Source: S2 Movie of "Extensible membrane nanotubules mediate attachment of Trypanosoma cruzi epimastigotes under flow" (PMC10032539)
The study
The authors let Trypanosoma cruzi epimastigotes (DA isolate, TcI genotype), the flagellated form found in the gut of the insect vector, settle on the floor of a parallel-plate flow chamber. They then pump phosphate buffered saline over them at controlled rates and film how attached parasites respond mechanically to shear stress.

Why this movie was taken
It shows one surface-attached epimastigote exposed to a shear stress of 1.55 pN/µm2, a level above the 0.31 to 1.24 pN/µm2 used in the study's pulse series. It is a single transmitted-light panel in grey; the relief look suggests differential interference contrast (DIC). No fluorescent marker is visible. The exact objective, the flow direction and the moments when flow starts or stops are not stated for this file. The methods say videos were taken at 10 frames per second with 100 ms exposure, but no clock is printed and the playback rate is not confirmed. Scale bar 20 µm.

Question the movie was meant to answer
How do the position, shape and surface contact of an attached epimastigote behave over time at this shear stress?

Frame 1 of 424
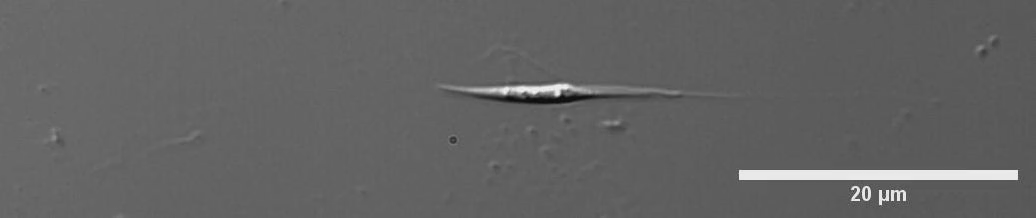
This is a single *T. cruzi* epimastigote, the replicating form that lives in the triatomine gut and must hold on there while fluid moves past. A corset of subpellicular microtubules beneath the plasma membrane gives the cell its stiff yet bendable spindle shape. The flagellum leaves its pocket near the nucleus and kinetoplast, runs attached along the anterior body, then continues free. It normally beats from tip to base and pulls the cell flagellum-first, and in the insect it also adheres to the gut lining. The experiment drags buffer across an attached cell at 1.55 pN/µm², testing whether its contacts hold, slide or peel and whether the body deforms.

Here the parasite lies stretched and nearly straight, about 22 µm from end to end. The swollen middle, with the strongest relief, probably holds the nucleus and much of the cytoplasm. One end draws out into a long taper and a very fine thread, most likely the anterior end and free flagellum; the shorter point would then be posterior. So straight a posture could mean that flow already aligns the cell, or simply that it settled this way. One frame cannot separate these, nor show which part is anchored or whether the flagellum is beating.

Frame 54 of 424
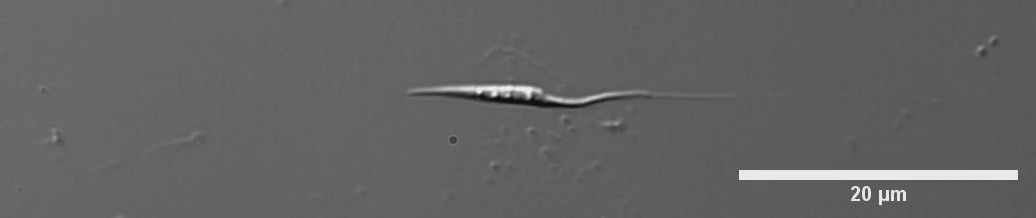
The parasite keeps its far anterior anchor while the rest of the cell shifts about 2 µm posterior-end first. The body holds position until about frame 27, then slides, fastest at first and slowing by frame 54. Normal swimming would pull it flagellum-first, so drag toward the posterior end is the likelier cause, although flow direction is unstated and flagellar pushing cannot be excluded.

The flagellum is active from the start: small distal bends at frames 9 and 18 leave the cell where it is, whereas a deep flex of taper and body at frame 27 comes just as the slide begins. Bends near the tip (frames 47–50) and later just ahead of the body (frame 54) fit tip-to-base beating, but do not prove it.

The thick taper moves with the body, while the fine thread lengthens from roughly 4.5 to 6 µm and its far end stays nearly fixed. A microtubule axoneme barely stretches, so I would revise the first note: the thicker taper probably contains the flagellum, and the thread may be a membrane tether drawn from its attached tip. A much fainter line continues straight ahead of the thread for at least another 9 µm, so the final anchor may lie well beyond the thread's visible end.

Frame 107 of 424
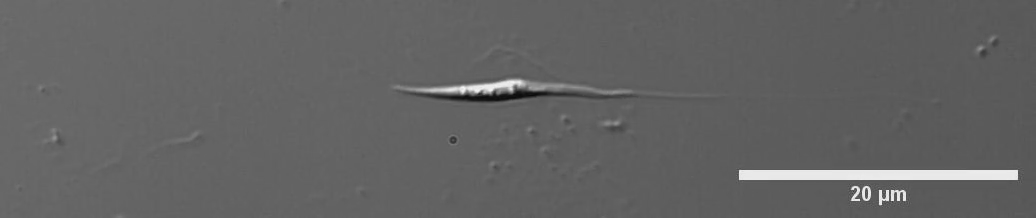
The parasite stays held by its far anterior end, but its rearward slide is now a slow creep broken by one step. From frame 54 to 98 the body and its granules drift only about 0.5 µm posterior-end first; by frame 107 they have moved roughly 0.8 µm more. The granules keep their spacing, so the whole cell is sliding rather than stretching.

The flagellum beats several times during the creep, with bends running from near the tip to beside the body around frames 76–78, 86–90 and 94–97, yet the cell hardly moves. That strengthens the case for tip-to-base beating and shows that an ordinary beat does not by itself dislodge the cell. The step instead follows an unusual posture at frames 98–101, when the distal flagellum swings aside and drags the near end of the thread with it before the taper straightens. This perhaps changed the load on the anchor, letting drag move the cell, although a flow change at that moment is possible.

The thread's far end stays nearly fixed while its base follows the flagellar tip, and it lengthens slightly to 6.5–7 µm. That fits a taut membrane tether better than slack, but its composition remains unproven.

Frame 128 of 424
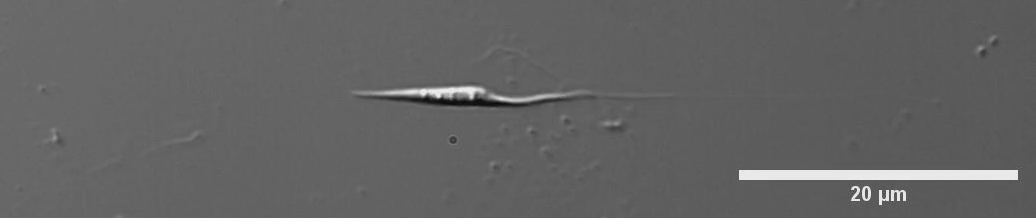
The parasite now slides steadily instead of creeping. The body moves about 2.9 µm posterior-end first in 21 frames, roughly ten times faster than the earlier creep. Its granules keep their spacing, so the cell is carried along intact by its stiff cortex rather than stretched.

The thread no longer lengthens: its visible far end shifts back about 3 µm with the cell, leaving it near 6 µm. The contact at the thread's end has therefore probably yielded and is dragging. That is not the loss of all anterior hold, because the much fainter line still runs straight ahead from the thread's new end to the same distant region. This line must be lengthening as the cell retreats, as expected if membrane is being drawn out of the cell under drag, although a slipping remote end cannot be excluded.

Flagellar bends recur, and the distal bend at frame 124 lies beside the body by frames 127–128, as in tip-to-base beating. Sliding continues, slightly slower, while the taper is straight at frames 117–121, so a strong bend is not needed at each moment. Drag remains the likelier driver, with beating perhaps modulating it.

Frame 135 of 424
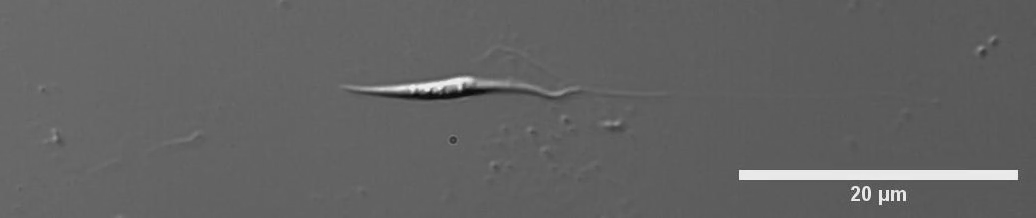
The parasite keeps sliding posterior-end first, but unevenly. The body hardly moves through frame 130, travels most of its roughly 0.8 µm by frame 133, then slows. The visible end of the thread shifts back about 0.5 µm and its length stays near 6.5 µm, so the anterior contact is probably still dragging rather than firmly fixed or fully released.

The consecutive frames strengthen the case for tip-to-base beating: a distal bend sharpens at frames 129–130 and its crest moves about 1 µm toward the body by frame 131. The flagellum then sweeps sideways, blurring the taper at frame 134, and by frame 135 the taper arches the opposite way while the body tilts and bows with it. The stiff microtubule cortex apparently transmits this bending along the cell. The taper beside the body stays soft at frame 135, perhaps because it has lifted from the floor. That reversal brings little extra backward travel, so beating and net sliding are not tightly coupled.

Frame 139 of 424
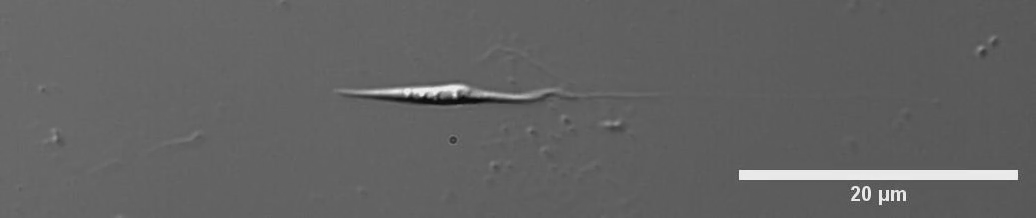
The flagellum completes a stroke and the parasite makes another short slide, about 0.4 µm posterior-end first. The bend crest moves roughly 0.6 µm toward the body by frame 136 while the granules stay put, more evidence for tip-to-base beating. At frame 137 the taper beside the body flips sideways, fast enough to blur near its base. The body then loses its tilt and most of the slide occurs by frame 138, slowing as the bend flattens at frame 139. Here slide and stroke coincide, so the stroke may briefly lower surface friction or push the cell backward; one cycle cannot establish cause.

The faint line still continues the thread about 15 µm farther, straight toward the same distant place. A remote attachment therefore probably still holds, and the thread's visible end marks where a thicker stretch gives way to a thinner one. The line is most simply a long membrane tether; material left on the floor as the cell moved is the alternative.

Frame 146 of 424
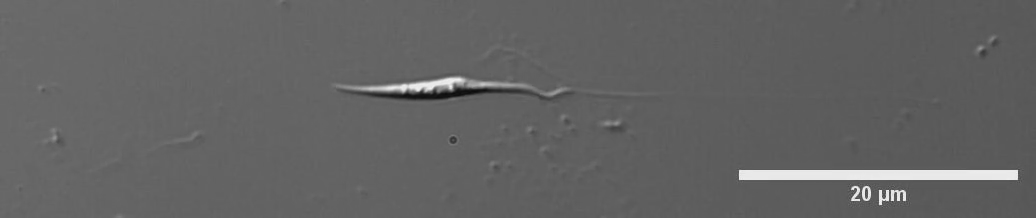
The flagellum completes another beat, but this time the parasite gains almost no backward travel from it. The body creeps about 0.3 µm posterior-end first, mostly by frame 143, while the bend beside it deepens. The taper then blurs sideways at frame 144 and flips to the opposite side by frame 145, with granules barely advancing along the cell axis. This weakens the suggestion from frame 139 that a stroke itself releases or pushes the cell backward; drag against surface friction remains likelier, with beating perhaps an occasional modulator.

The flip swings the front of the body about 0.5 µm sideways, and by frame 146 the whole cell is bowed, its posterior point curving too. So the cortex again transmits flagellar bending, and the body is probably only loosely held to the floor. A new, opposite distal bend sharpens at frames 145–146.

The thread tilts as its base follows the flagellar tip, while its visible far end stays put. That favours a tether still held farther out, though its attachment is not resolved.

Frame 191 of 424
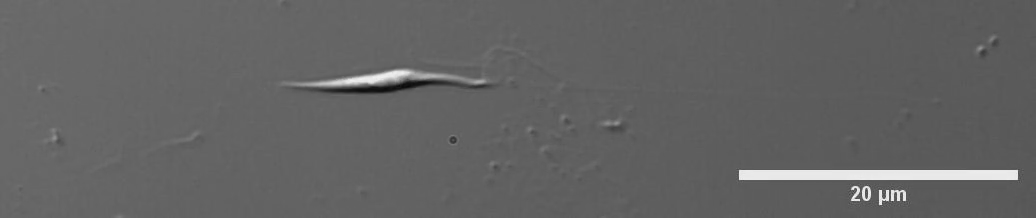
The parasite loses much of its local hold at the end of this interval, but probably not its tether. It first creeps posterior-end first, only about 0.5 µm by frame 176, then slides 1 µm by frame 183 and roughly 2.2 µm more by frame 191, almost half of that in the last frame. A flagellar stroke sweeps through at frames 178–179 as the slide quickens, yet the taper is nearly straight at frames 180–183 while sliding continues. This fits adhesive contacts failing under sustained drag, with fewer left to share the load and the stroke at most a trigger.

The thread follows the flagellar tip until frame 189 and is gone from it at frame 190. The finer line remains, running straight ahead from the flagellum. A faint filament about 5 µm long now lies back alongside the taper, possibly the thread released at its far end and swept toward the posterior. One contact has therefore probably let go while a thinner tether still holds.

By frame 191 the granules and taper lose their crisp relief while floor particles stay sharp, so the body has probably lifted or rolled. The taper looks about 1.5 µm shorter, more likely tilted than contracted.

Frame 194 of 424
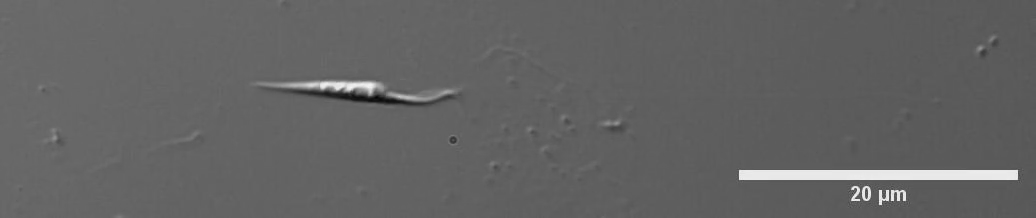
The parasite keeps sliding posterior-end first, about 1.9 µm in three frames, but each step is shorter (roughly 1.0, 0.6, then 0.3 µm). A cell free in steady flow should not slow like this, so a contact or tether probably still holds.

The flagellum swings its distal part sharply sideways, curving by frame 193 up to a small arc on the floor and swinging clear of it at frame 194. The arc stays where it was in the first frame, before this part of the flagellum had reached it, so it is older material or debris. The flagellum may have snagged on it briefly, but it need not have held the cell.

The fine distant line still runs straight ahead through frame 193 and is fainter but detectable at frame 194. It leads toward the bend of the flagellum while the tip curls elsewhere, which suggests that the tether joins the flagellum behind its tip and leaves the tip free to beat.

The flagellum still bends: its base blurs at frame 193, then the bend flattens. Meanwhile the body levels and its granules turn crisp, consistent with rolling or settling back toward the floor.

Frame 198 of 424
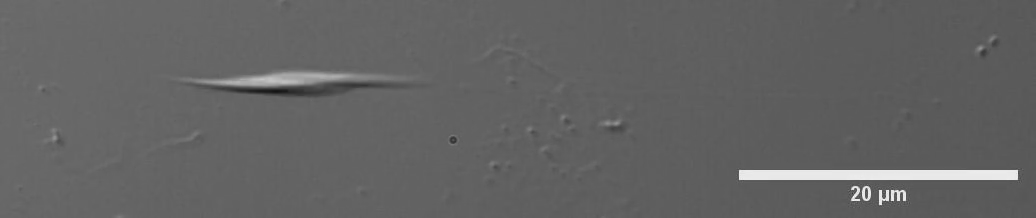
The parasite is suddenly carried off posterior-end first. Through frame 197 the body and granules creep only about 0.2–0.3 µm per frame; by frame 198 the whole cell has jumped roughly 4 µm. Its granules smear along the cell axis while floor particles stay sharp, as expected for fast motion during the exposure, though lifting may add blur.

The flagellum swings over at frame 195, its tip reaching back toward the anterior side and hooking. The tip then stays nearly fixed through frame 197 as the body creeps away and the hook and taper straighten. That fits an anterior attachment taking up slack and tightening, then one contact giving way under drag; a rise in flow, or the body lifting into faster fluid, cannot be excluded.

The parasite is still not free. The faint distant line is clear again at frame 195 and still present at frame 198. At this shear stress, buffer with the viscosity of water would move about 1.5 mm per second only 1 µm above the floor, so a released cell should leave the field within a frame or so at the stated rate. The parasite stays spindle-shaped, so its adhesion yields before its stiff cortex does.

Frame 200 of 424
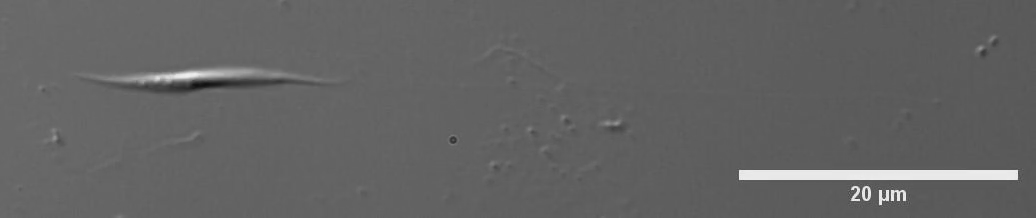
The parasite is braked almost at once: it runs about 5 µm posterior-end first by frame 199, then only about 1.4 µm by frame 200. A cell drifting freely in steady flow should keep its speed, so a long tether has probably come up tight, although a new contact or a drop in flow would also slow it. The faint line running straight ahead of the cell is detectable in both frames, which favours the tether. In rolling neutrophils, the snapping of one load-bearing tether lets the cell make a similar sudden jump in the flow direction [PMC4928115].

The granules, smeared at frame 199, turn crisp in the posterior half at frame 200, while the anterior half stays soft. The posterior half is therefore probably back near the floor with the front slightly raised, or the cell has rolled.

The flagellar taper, straight at frame 199, curves gently by frame 200, perhaps a renewed beat. The cell keeps its length near 19 µm, so its cortex survives both the run and the stop.

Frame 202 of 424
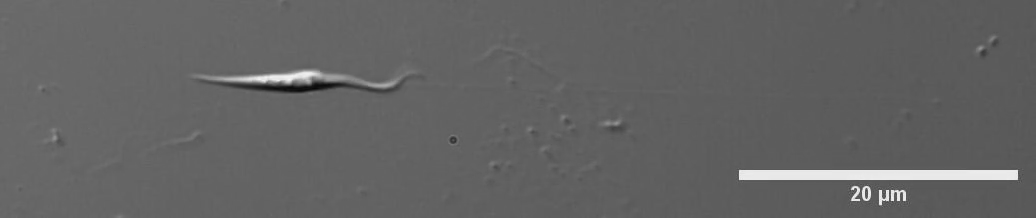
The parasite reverses and springs back flagellum-first. Its body returns about 6 µm by frame 201 and roughly 1.5 µm more by frame 202, regaining some 70% of the 10 µm it ran over the three frames before. Such a fast, decaying recoil suggests stored elastic tension pulling it home, most likely because drag dropped, either as flow eased or as the cell came back down into slower fluid near the floor. In a companion movie of this study in which flow is stopped, a tethered epimastigote likewise springs back about 10 µm, though over some 30 frames. A straight line continues anteriorly from the bent flagellum, clearest at frame 201, strengthening the case for a long tether still held far ahead. A flow reversal cannot be excluded, and so quick a jump makes swimming alone less likely.

The flagellum bends sharply near its tip at frame 201 and forms an S by frame 202. The line runs ahead from beside the bend, not along the raised tip. The body advances farther than the tip, so the flagellum may be beating, buckling as tension eases, or both. The granules turn crisp, suggesting that the body settles or rolls. The cell looks about 2–3 µm shorter end to end; bending explains part, and tilt or relaxation of stretch perhaps the rest.

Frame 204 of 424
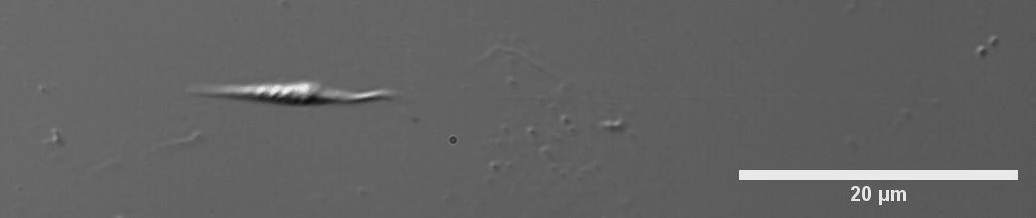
The parasite's recoil has run out: after returning about 7 µm over the two frames before, the body gains only 0.2–0.4 µm flagellum-first by frame 203, then slips back about as far by frame 204. That near-stop suggests the elastic pull is nearly spent or balanced by renewed drag; flow cannot be read directly. The distant line is faint but still present and straight, so the tether is probably neither lost nor hanging slack.

The body also moves about 0.8 µm sideways, mostly by frame 204, so little floor contact resists it. Its smooth flank resolves into oblique ridges of relief, probably granules turning into view as the cell rolls; twisting of the cortex is possible.

The flagellum flattens its S-bend, yet the cell's visible length falls from about 17 to 15 µm. The outermost flagellum has swung aside and faded, leaving only a small spot beside the cell's line at frame 204, and the posterior point is soft. The ends have therefore probably turned or tilted out of focus, which weakens the previous note's idea of relaxing stretch.

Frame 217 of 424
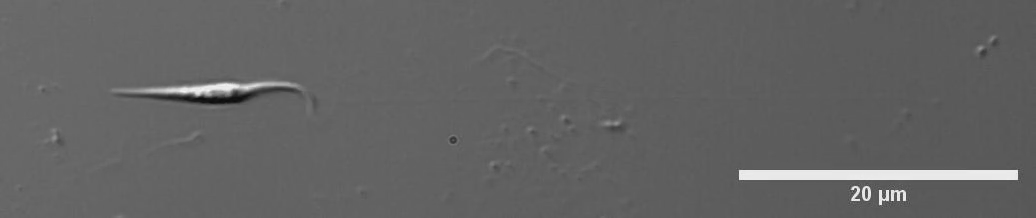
The parasite is being carried posterior-end first again, in a stop-start slide of about 5 µm. Its body creeps until frame 208, jumps about 2.4 µm in the single frame 209, then rebounds about 0.7–0.9 µm flagellum-first at frame 211. It stalls until frame 215 and moves about 2 µm more by frame 217. Stalling and restarting under drag fits contacts catching and yielding, and the rebound fits an elastic hold; changing flow could do both.

The flagellum keeps bending during the stall, which again separates beating from net travel. By frame 217 it arches the other way and its tip hooks sideways, yet the faint line still runs straight ahead from the hook. The tether therefore probably pulls on the flagellum behind its free tip.

A minute strand appears beside the front of the body as the cell slides back and stays fixed relative to the floor through frame 216; at frame 217 the arching flagellum covers it. It may be adhering membrane or material that the cell had been lying over.

The posterior point sharpens by frame 206 and visible length recovers to about 17 µm by frame 208, supporting the earlier tilt explanation. The oblique ridges give way to a smooth flank, then granules, as expected if the cell rolls.

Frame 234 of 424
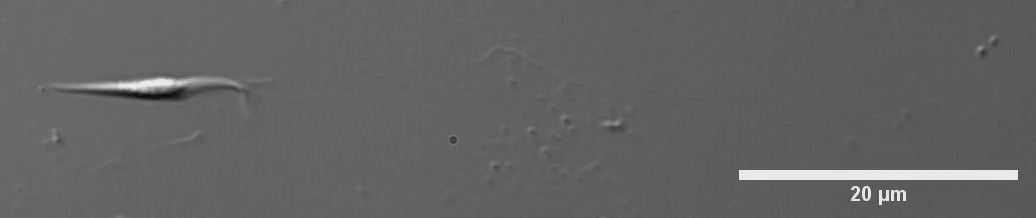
The parasite stalls and then slides posterior-end first in two bursts, so surface contacts are probably still catching and yielding under drag. Its body barely moves through frame 225, travels roughly 1.6 µm by frame 228, nearly pauses until frame 232, then covers about 2.3 µm by frame 234. A varying flow could produce the same pattern.

During the stall the flagellum beats vigorously, its distal part flipping from side to side every frame or few, again without net travel. These sideways swings are several times larger than while the thread was taut at its tip, consistent with a distal flagellum that is now free. The faint line still runs straight ahead from near the flagellar bend (clearest at frame 230) while the tip hooks off it, so the tether probably joins behind the tip.

At frame 228 the posterior half blurs and broadens while the front stays crisper, so it has probably swung or lifted. Oblique granule ridges appear by frame 223 and give way to a smoother flank by frame 234, consistent with further rolling.

The short, fine strand is visible beside the flagellum from frame 218 and keeps its place as the cell slides, until it projects beyond the flagellar bend at frame 234. It lies off the faint line here, and whether it connects to the cell is unresolved.

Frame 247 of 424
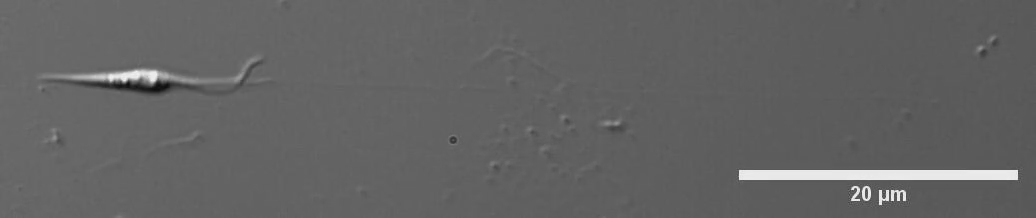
The parasite stops losing ground steadily and now rocks to and fro, ending only about 1 µm farther posterior-end first. Its body advances roughly 1 µm flagellum-first by frame 236, falls back almost 2 µm by frame 238, edges forward about 0.8 µm by frame 240, drops back about 3 µm by frame 244, then regains nearly 2 µm by frame 247. Contacts that only catch and yield under drag would not bring it back, so an elastic hold is probably opposing drag, with the faint tether ahead the best candidate. Pulsing flow remains possible.

The flagellum's tip swings from side to side, ending in a deep S-bend, but the advances and retreats do not consistently follow the side to which it swings. Flagellar pulling is therefore not clearly the driver.

The fine strand stays fixed as the flagellum is drawn back past it. At frame 243 it lines up with the flagellar end, and by frame 247 it projects from the flagellar bend. The faint distant line swings toward the same line as the cell shifts sideways, so the strand may belong to the tether, though contact is unresolved.

The body alternates between smooth flank and granular relief, and its posterior half softens at frames 236 and 245, so it is probably rolling and tilting on a loose hold.

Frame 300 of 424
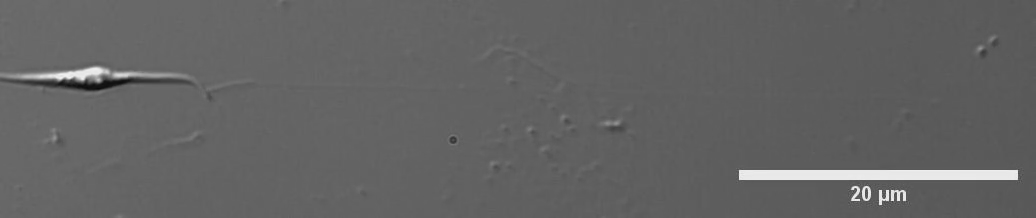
The parasite gives up its rocking and creeps posterior-end first again, about 4 µm in total and in steps. It falls back about 1.5 µm by frame 251, regains over 1 µm by frame 256, then creeps back nearly 1 µm by frame 273. A quick 1 µm step follows at frames 282–286, then a stall to frame 295 and another 1 µm by frame 300. The granules keep their spacing and stay crisp, so the stiff cell is probably sliding close to the floor as its hold yields under drag.

The flagellum holds much the same distal hook until frame 284, with only small swings, and flips it to the other side at frame 285, during the quick step. From then on its tip crosses the fine strand and the strand tilts. The strand's far end, nearly fixed until then, starts to shift back, and the faint distant line runs on from it far ahead. I would therefore revise the notes that treated the strand as floor material: it is probably part of a tether now loaded through the flagellum just behind its tip. Strand and line meet at a slight angle, so some other contact or stiffness may act there.

The quieter flagellum may itself reflect the load, since the authors report that a tether drawn from the flagellum reduces beating. The posterior point is now at the field edge, so cell length cannot be judged.

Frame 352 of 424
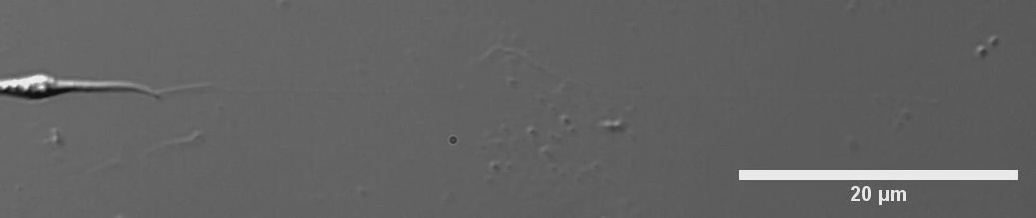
The parasite keeps losing ground slowly, sliding about 4 µm posterior-end first in uneven steps of roughly 1 µm or less. It almost pauses around frames 312–317 and slows again by frame 343. A fully released cell should be swept away, so some hold still brakes it.

The short strand ahead of the flagellum now travels with the cell: its far end shifts back about 3 µm and the flagellar tip about 3.6 µm. This strengthens the tether reading. The distant line, faint in single frames, still runs from the strand to the same distant region as at the start of the movie, with its far part nearly unmoved. The thinner part is therefore probably lengthening as membrane is drawn out, rather than its remote end slipping.

The flagellum keeps much the same hook until frame 343. Then its tip nearly holds while the body slides and shifts about 0.4 µm sideways, opening the hook toward the strand. Tension probably straightens it, although a beat remains possible. Granule spacing is preserved, so the cortex stays intact.

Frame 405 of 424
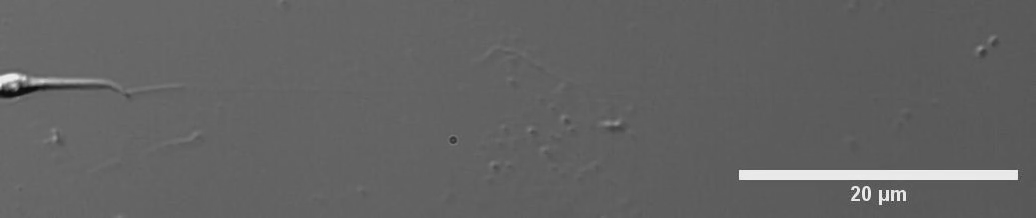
The parasite's rearward creep comes to a stop, so whatever holds it is now balancing the drag. The body slides about 0.5 µm posterior-end first in each interval to frame 370, roughly 1 µm more by frame 379, then stays within about 0.2 µm through frame 405. If flow had simply dropped, a tense tether should have pulled the cell forward, as the recoil near frame 201 suggested. The near absence of recoil therefore favours drag matched by tether tension or floor contact, though tension may already be low.

The strand ahead of the flagellum slides back with the tip, keeps its length near 4 µm, then stops with the cell. The distant line is clearest in line with it at frames 361–370, supporting a tether held far ahead.

The distal hook deepens by frame 370, opens as the body slides, then re-forms by frame 405 without net travel. The flagellum is probably still beating weakly, although changing tension could also bend it. Most of the body lies outside the field, so its posterior contact cannot be judged.

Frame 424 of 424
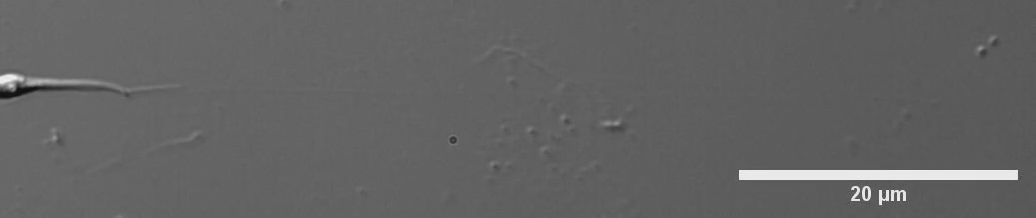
The parasite ends the movie braked rather than swept away. The front of its body slips back about 0.2–0.3 µm by frame 408, then stays within roughly 0.2 µm to the end. The flagellar tip barely moves, and the strand ahead of it shifts back by 0.3 µm at most, so drag and hold still appear balanced, provided flow continues.

The distal hook opens during the small slip, stays shallow through frames 411–421, and partly re-forms by frame 424. The front of the body shifts about 0.3 µm sideways and mostly returns, pivoting about the nearly fixed tip. Weak beating or a small change in tension could explain this; no vigorous stroke is visible in these samples.

Across the movie, the cell loses ground in slips, stalls and one large recoil while its visible parts stay intact. Surface hold therefore yields before the microtubule-supported cortex, probably with a long anterior tether preventing full loss. The distant line still runs straight from the strand to a place at least 13 µm ahead of where the flagellar tip began, now more than 50 µm from the tip. The near end has moved with the cell while the far end has not, so it behaves as a tether hinged at a distant anchor, although the anchor itself is not resolved.

